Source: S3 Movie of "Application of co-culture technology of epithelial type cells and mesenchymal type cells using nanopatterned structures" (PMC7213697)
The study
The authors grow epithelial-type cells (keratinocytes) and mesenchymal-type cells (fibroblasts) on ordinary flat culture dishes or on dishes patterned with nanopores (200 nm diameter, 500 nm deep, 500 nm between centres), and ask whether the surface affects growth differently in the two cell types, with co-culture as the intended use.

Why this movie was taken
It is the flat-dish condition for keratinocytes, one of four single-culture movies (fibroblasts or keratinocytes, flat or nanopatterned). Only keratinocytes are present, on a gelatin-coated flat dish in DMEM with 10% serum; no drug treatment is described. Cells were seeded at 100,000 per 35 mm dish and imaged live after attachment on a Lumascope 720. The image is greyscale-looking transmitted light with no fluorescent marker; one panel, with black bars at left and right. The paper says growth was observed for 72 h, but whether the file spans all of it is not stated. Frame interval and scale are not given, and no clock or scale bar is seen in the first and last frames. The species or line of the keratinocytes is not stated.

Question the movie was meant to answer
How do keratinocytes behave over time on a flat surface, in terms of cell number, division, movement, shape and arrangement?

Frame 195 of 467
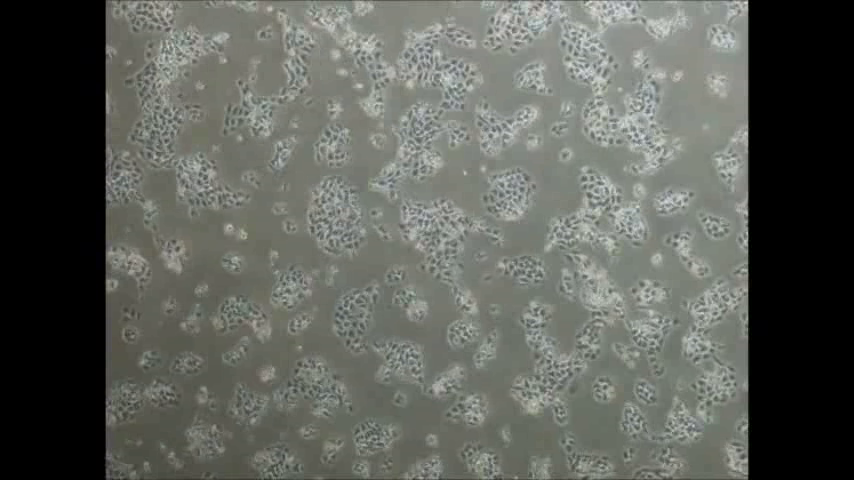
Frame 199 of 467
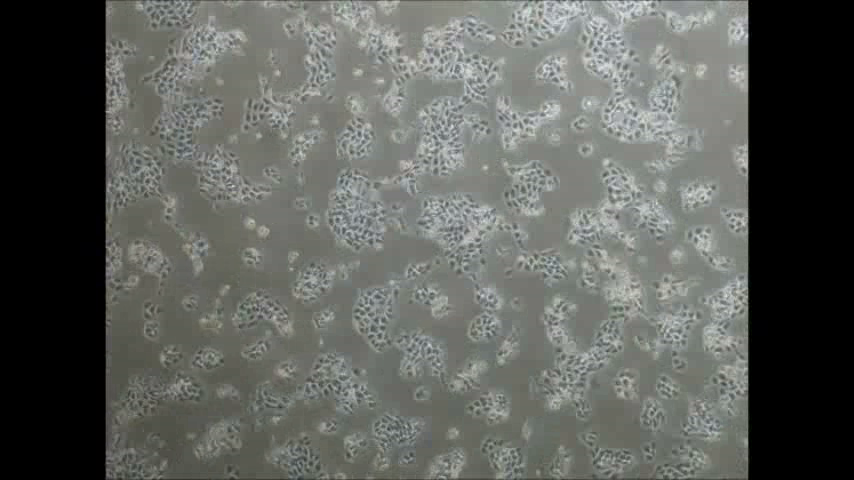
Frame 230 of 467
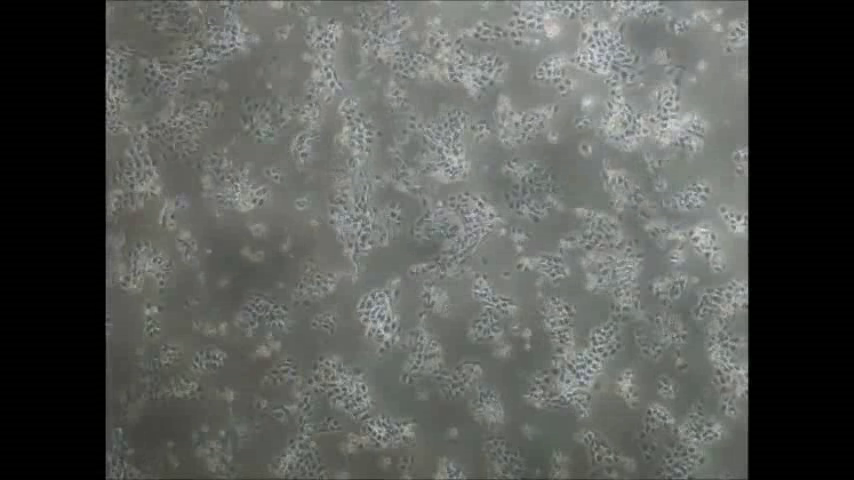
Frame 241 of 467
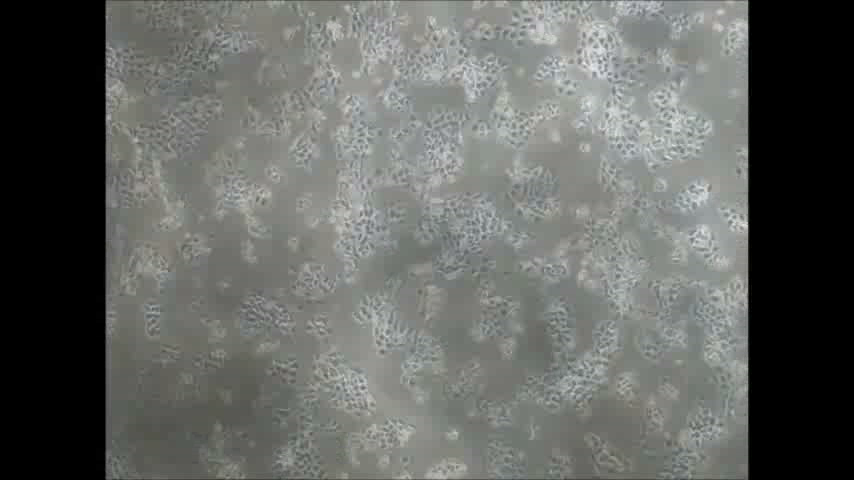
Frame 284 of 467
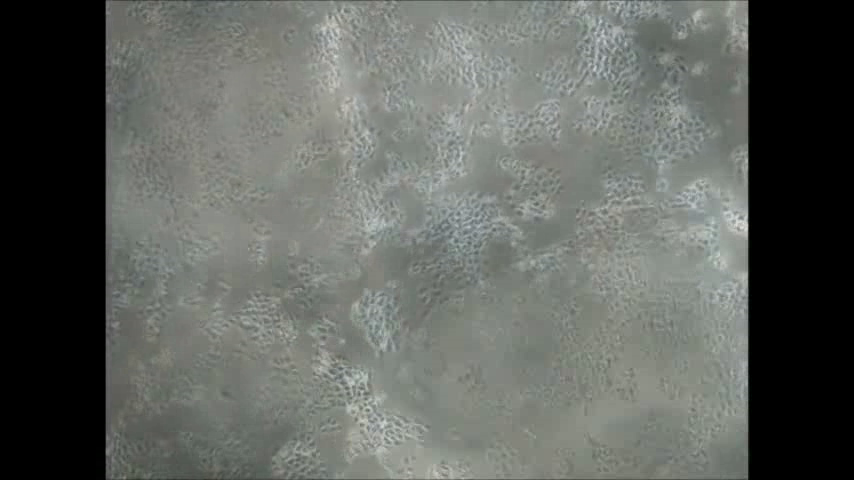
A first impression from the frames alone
One gap appears to persist for about 270 frames, from open bay to enclosed oval hole, without closing. Frames: a U-shaped island is clear by 187-200. The bare bay between its arms can be followed at nearly the same place through about 280, although both arms are only a few cell widths away. When the view clears at 361, a smooth oval hole of similar width lies at that place, with sheet below it where the base of the U had been. The hole keeps nearly the same size and shape to 467. Established: epithelial gaps only a few cells wide commonly close by crawling and purse-string contraction. Inference: large late gaps may be inherited from how islands linked, with the bay sealed at its mouth rather than filled from its sides. Rim tension may balance crawling, or the patch of gelatin may be poor. The notes report persistent gaps but do not trace one back to the island stage. Caution: 284-360 is largely obscured, so continuity there is inferred from position.

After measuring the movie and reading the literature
Sheet-wide slowdown leaves a shrunken gap open
In one movie, a bare bay between two arms of a skin-cell island shrank to roughly a fifth of its area and became an enclosed hole that then stayed open, as did all 22 similar gaps measured in the sheet, so its persistence is part of a general slowdown per frame (or of more closely spaced pictures) and not special to this hole.

What cannot be tested comes first: the movie has no clock and no molecular label, and this is one sheet. Why gaps stop closing therefore stays open.

Late in the movie an oval hole sits in the keratinocyte sheet. The first reader proposed that it is the old bay of a U-shaped island, kept open for 270 frames. The identity holds for this one hole. After the stage jump at 197 the field is almost still, and frames 199 to 360 register onto 361 with one clear peak and a shift of 4-8 px. With local contrast restored, the bare patch is followed to 291, already nearly enclosed, and appears again at 347-359.

The constant size does not hold for the first half. Bare area fell from about 1,700 px to about 310 px by 361, and width from 43 to 20 px. Sides advanced and the mouth closed. Cells could enter most of this ground, which weakens the poor-gelatin idea.

From 361 to 467 the hole does stay near 310 px, but 22 of 22 comparable gaps also persist, and bare floor stays flat at three thresholds. A balance of forces at one rim is not called for. Texture turnover time rises from 6 frames to 22-32, then above 44, so the last 106 frames equal about 20 early ones. Over early windows of 22-28 frames gaps hardly vanished either: 0/7, 1/21, 1/18 and 1/20. The sheet is slow, not dead, since neighbours round the hole still rearrange.

Two results go against a pure slowdown. The nanopattern sheet lost 19 of 112 gap-windows in 28 frames, only about 2-3 of its turnover times, so late flat gaps may be hindered in some further way. And the step changes at 361 and 423 coincide with image jumps, as a changed recording interval would give. Gradual slowing within 361-409 points the other way. Division could not be scored.

The paper neither describes nor measures these gaps. It says keratinocytes kept growing, and its CCK-8 rises slightly at day 3, against a full stop in sister dishes; its day 3 still shows an incomplete sheet. Slowing with density, near-static keratinocyte sheets and gaps that stay open are known. What is left is one traced hole in a sheet that stalled before confluence. Score low; time stamps or a late medium change would decide.

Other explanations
1. Rim tension balancing crawling at this hole (first reader). For: bright rim in places. Against: 22/22 gaps of many shapes persist together; no label. Not directly tested. About 7%.
2. Poor gelatin patch. For: non-adhesive gaps can stay open (PMC4309897). Against: cells advanced over most of the bay, and all gaps stall. The remaining floor itself was not tested. About 7%.
3. Mouth sealed, sides not filled. Against as stated: width 43 to 20 px; the mouth closed too.
4. New hole opened during 293-346 in the same place. Against: oval already at 283-291 and seen at 347. About 5%.
5. Shorter interval after 361. Fits the steps at 361 and 423; cannot be excluded; about 40% as the cause of the apparent slowing.
6. Stress from whatever gave the bright curved fringes at 284-360 (condensation, fluid film or low medium). Timing fits; the gap background becomes greener (G minus R 4.8 to 9.0), but colour balance is uncontrolled. Untested, about 15% as trigger.
7. A hindrance to closure beyond slowing in late S3 (see S4 comparison). About 15%.

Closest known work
Nearest for slowing: PMC7404176 (opened), MDCK seeded sparse slow with rising density until jammed over 6 days. Same: density-linked slowing. Different: full layer, no traced gaps. 
PMC9371707 (opened): HaCaT monolayers move little 20 h after plating and when serum-depleted, and restart with serum. Different: confluent.
Nearest for open gaps: PMC4309897 (opened), HaCaT always close 100 um non-adhesive gaps, 150 um in ~20% of cases, 200 um not; MDCK fail at 100 um after ~40 h. Different: patterned gap, rim-specific.
PMC4510701 (opened): edge curvature sets closure speed in adhesive gaps.
PMC13469578 (opened): simulated persistent holes opening inside full layers; ours is inherited.
PMC12527913, PMC13404738, PMC5390311: abstracts only.
Left as new: only that one late hole was traced to an inter-island bay and stalled along with 21 others before confluence. Searches for this found no match but were thin.

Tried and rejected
Contrast-dependent coverage threshold, replaced by a locally scaled one checked at three settings. Overlapping-component area per gap, rejected because components merge. Bright rounded-cell count as an interval-free division test: uninformative, halos and sharpening dominate, so the interval question stays open. LoG counts drop after 361 (2,730 to 2,337), against growth but contrast-dependent; only "no net rise" is used. Gap fractions at 253-291 are distorted by fringes and not used as a trend.

